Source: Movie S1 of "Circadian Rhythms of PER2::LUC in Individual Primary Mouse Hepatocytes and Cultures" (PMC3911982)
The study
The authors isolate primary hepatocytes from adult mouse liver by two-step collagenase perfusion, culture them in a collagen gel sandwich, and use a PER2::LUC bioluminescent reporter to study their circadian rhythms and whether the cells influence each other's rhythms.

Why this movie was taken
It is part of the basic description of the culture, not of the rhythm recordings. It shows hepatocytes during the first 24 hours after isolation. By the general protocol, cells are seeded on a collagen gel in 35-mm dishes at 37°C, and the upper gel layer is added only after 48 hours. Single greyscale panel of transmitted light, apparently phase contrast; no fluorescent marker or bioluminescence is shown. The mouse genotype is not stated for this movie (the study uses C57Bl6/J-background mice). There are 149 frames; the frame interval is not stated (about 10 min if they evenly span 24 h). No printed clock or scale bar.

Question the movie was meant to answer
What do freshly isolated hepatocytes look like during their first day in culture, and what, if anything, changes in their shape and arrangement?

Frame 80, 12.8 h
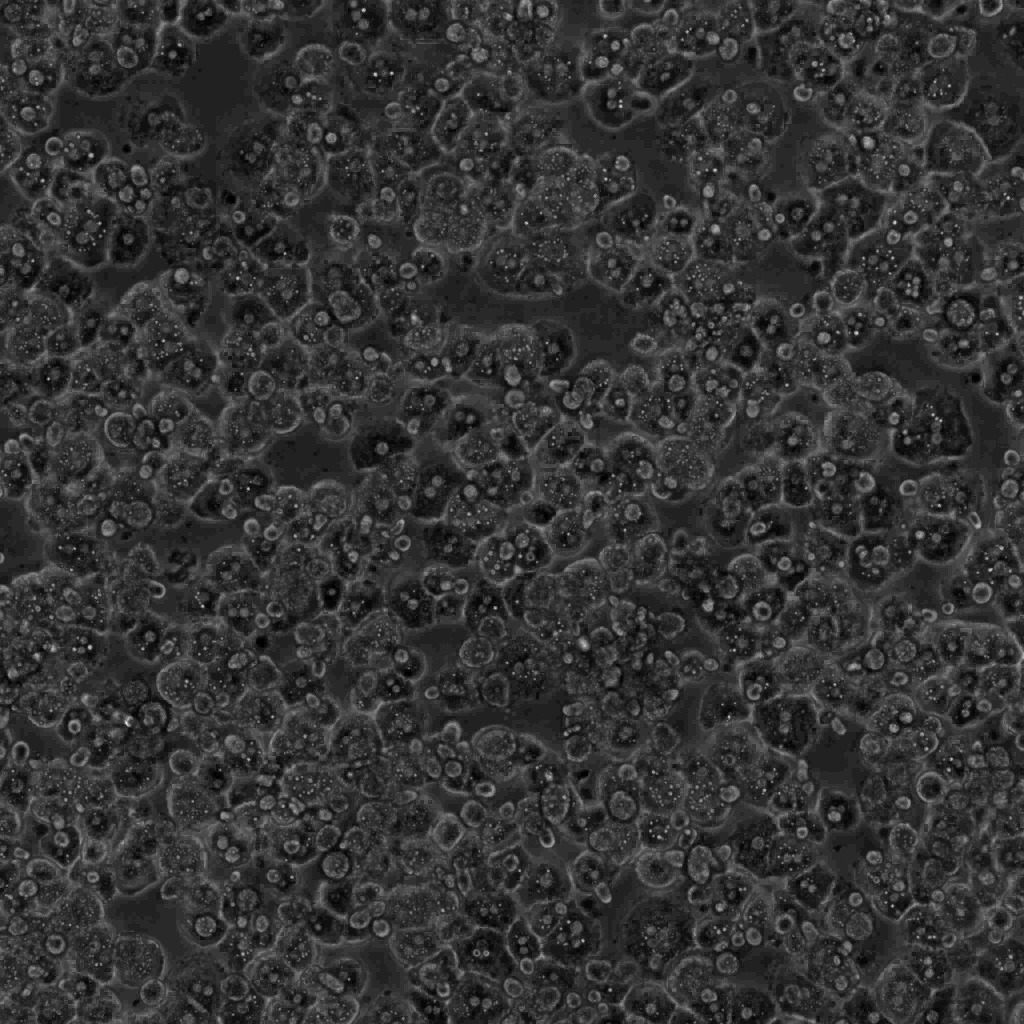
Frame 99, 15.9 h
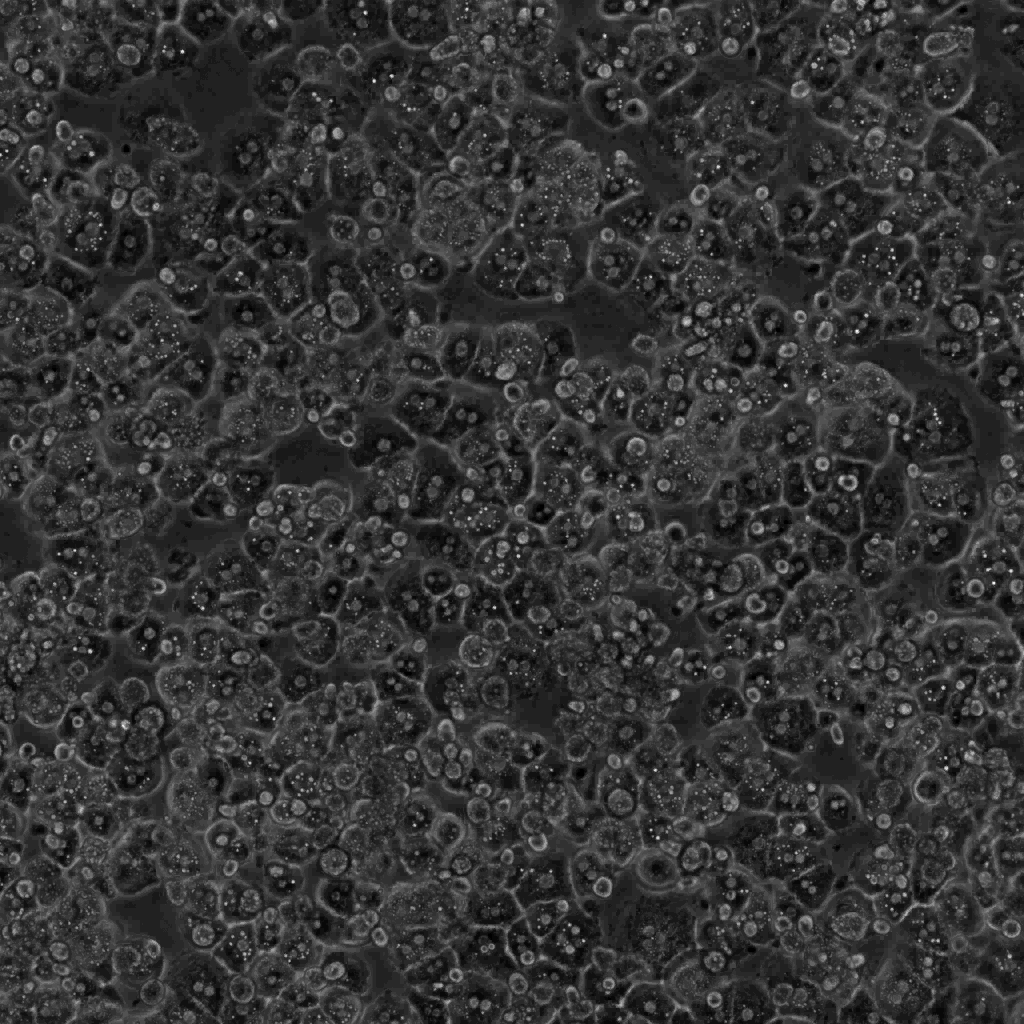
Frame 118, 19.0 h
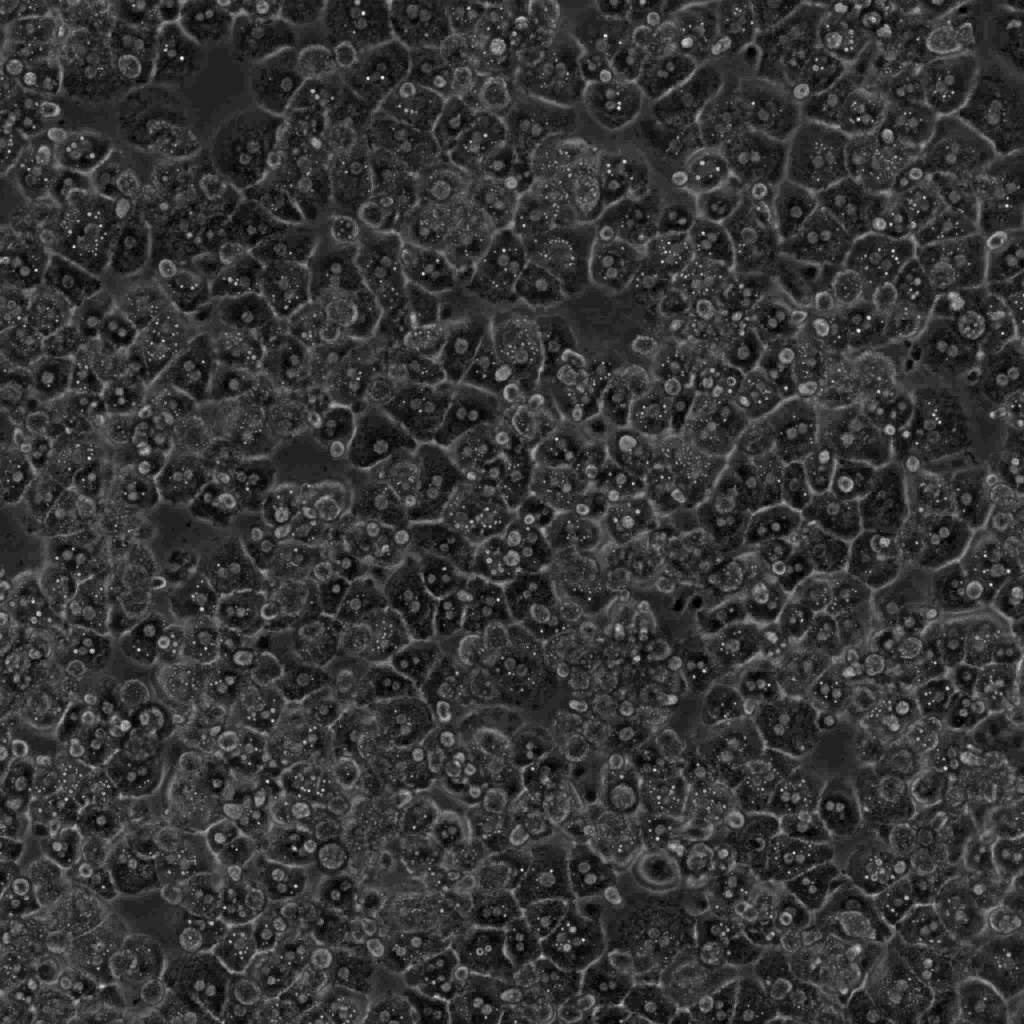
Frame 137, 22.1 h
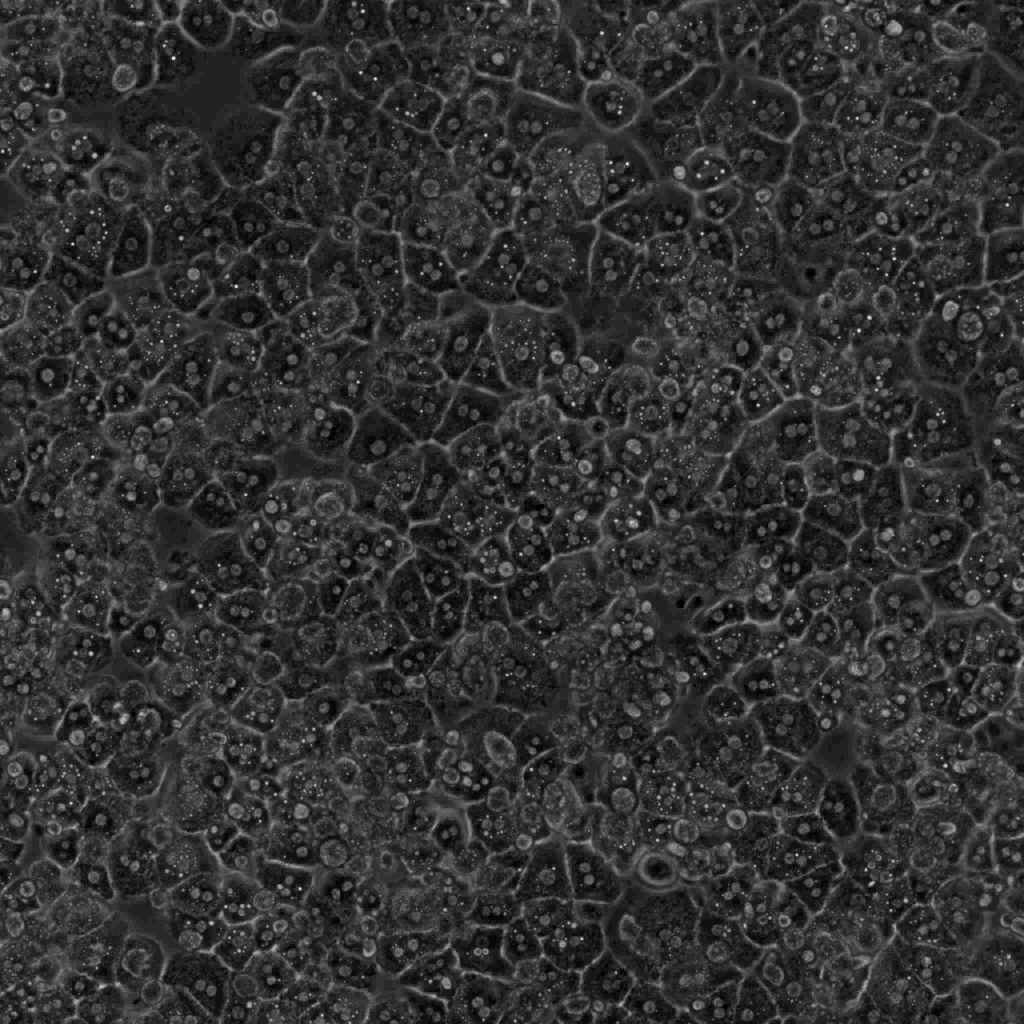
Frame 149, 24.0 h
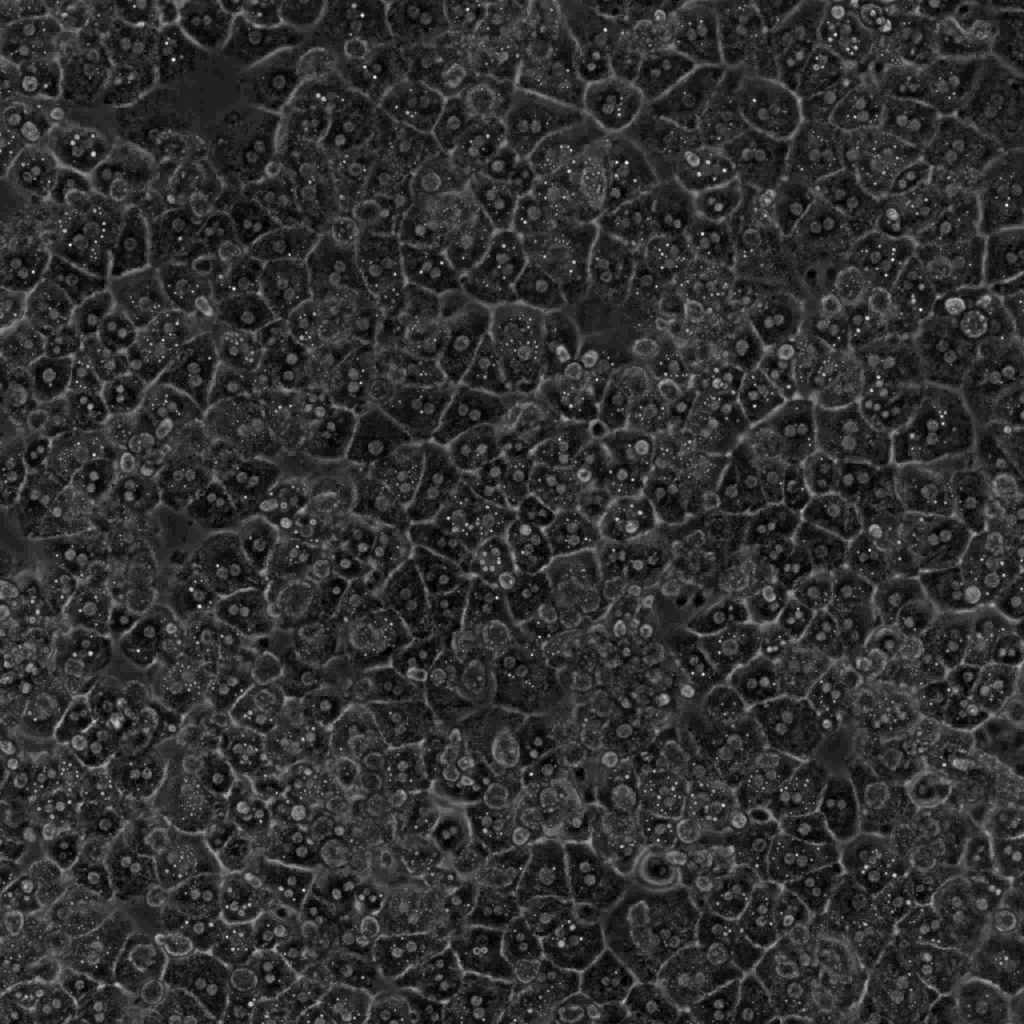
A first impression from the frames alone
A thin dark body emerges, rounds, crosses the gap and spreads again. Seen, and already logged in note 9: a dark patch leaves the gap's upper edge at about 19.3 h, becomes a ring by 20.4 h and flattens at the opposite hepatocytes by about 21.4 h, while hepatocytes barely move. The alternation between thin and round shapes is unlike passive drift of the refractile bodies. Inference: it is a motile non-parenchymal cell, such as a Kupffer or other immune cell, that survived the preparation. This would matter for attributing signals to hepatocytes alone in such cultures.

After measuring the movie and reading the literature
A small crawling cell among liver cells
In a dish of freshly isolated mouse liver cells, a small dark body, probably a crawling non-liver cell, enters a bare patch, rounds up, spreads again and fades from view within about two and a half hours; a second body nearby does something similar but ends as a flat strip, so its identity is less sure.

The cell type of this body cannot be tested here: there is no marker, no resolved nucleus and no second phase-contrast movie. What can be tested is whether it is one real, moving, shape-changing body, and it is.

Freshly isolated hepatocytes mostly stay where they land, flatten and join their neighbours. One bare patch is empty in the frames viewed from 60 to 119. At about 19.3 h a small dark body slides out from its upper border, spreads into a thin patch, gathers into a ring, meets the hepatocyte at the left/lower border, spreads again to the right and has faded by about 21.7 h. The ring is closed in 23 of 24 directions in frame 127 and 24 of 24 in frames 130 and 131, though only 15 of 24 in frame 129. Its core goes from elongated (axis ratio 2.2) to round (1.06). It travels 37 pixels net in eight frames. None of 16 bright bodies tracked nearby does so; the farthest goes 15 pixels, and the hepatocyte nucleus just above moves at most half a pixel. Drift, the first reader's refuting case, is thus not supported. Compression refreshes every ten frames and freezes faint detail, but the body moves across refreshes. The final step is a spread back into the gap, not a landing on the far side.

A scan of all gaps found one similar event two hours earlier. It moves 23 pixels, farther than 0 of 20 neighbours managed, but it ends as a strip (axis ratio 2.9) along a hepatocyte border, and may be a hepatocyte edge. A third candidate is weak. So the claim rests on one clear event.

Best reading: a small crawling non-hepatocyte cell, perhaps a macrophage. The serious rival is a hepatocyte lamella or bleb: the body appears and fades at hepatocyte edges, shows two lobes once and two spots once, and the gap narrows afterwards. The closed, free ring argues against it. At roughly one micrometre per pixel, an inferred scale, speed is 0.5-1 micrometre per minute, near the Kupffer mean in rat cultures and about ten times below telocyte-like cells.

The source paper describes the movie only as flattening and contact; Figure 1 shows stills without such a cell. Low-speed spins make carry-over plausible. Small motile cells among hepatocytes are already described in rat (PMC13511627). What is left as new is one unlabelled mouse example. Any effect on circadian signals is untested: S2 cannot resolve it.

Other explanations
1) Hepatocyte lamella, bleb or spreading edge: about 18% for the main event, about 45% for the second. For: appears and fades at hepatocyte edges; lower-gap grey level 53 in frame 131 to 38 in 141; second event ends as a strip along a new border with axis ratio 2.9. Against, main event only: closed ring in 127 and 130-131 and nothing left along its path. 2) Drifting debris: about 2%. For: bright bodies do jiggle (step up to 5.2 px). Against: 0 of 16 (frames 121-129) and 0 of 20 (109-116) travel as far as the dark bodies, and they stay bright and compact. 3) Separate objects seen in turn: about 4%. For: two lobes in 126, two spots in 133. Against: nearly continuous positions 121-131, spots in 133 joined by one edge. 4) Compression or focus artefact: under 1%, given movement across refreshes and stable neighbours. Within the 75% for a motile non-hepatocyte cell: macrophage 45%; other leukocyte, endothelial, stellate or unknown 25%; telocyte-like cell as in PMC13511627 about 5%, since those move at 6-12 micrometres/min, about ten times faster.

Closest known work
Nearest: PMC13511627 (opened, passages). Live imaging of rat hepatocyte and non-parenchymal cultures; small (about 11 micrometre) highly motile telocyte-like cells at low incidence, crawling over bare areas, between and beneath hepatocytes, rounding and elongating from the first hours on; Kupffer cells/macrophages at a mean of about 1 micrometre/min with dark soma and amoeboid shape change. Same: two-step perfusion culture, first day, small motile cell switching shape beside hepatocytes. Differs: rat; telocyte-like cells much faster; Kupffer cells tracked in non-parenchymal cultures. Left as new: one unlabelled event of this kind in mouse hepatocytes on a collagen gel. PMC6484008 (opened, passages): CD68, PECAM1 and vimentin assayed in human hepatocyte cultures with and without Percoll; no motility. PMC4519541 (opened, passages): time-lapse of mouse stellate cells and their Kupffer contamination; not hepatocyte culture.

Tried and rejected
Automatic transient-blob scan over all smooth gaps: recovered the known event (positive control, 123-134) and the second event, but most of its 163 dark hits are jumps at compression refreshes that stay frozen, so no rate per gap can be given. Five other gap areas viewed: no clear further crossing; the ring near (640,195) in frames 111-136 stays at a hepatocyte border and looks like a bleb or ruffle, which shows that hepatocyte edges here can make ring shapes. The 11 px shift of the "left nuc" patch is treated as a correlation failure because a bright body seems to have entered that crop; not checked further. Automatic nucleus sizing for scale failed (picked up granules). The first version of this report counted the second event as support for a motile cell; its measured shape does not distinguish it from a hepatocyte edge, so that was narrowed.

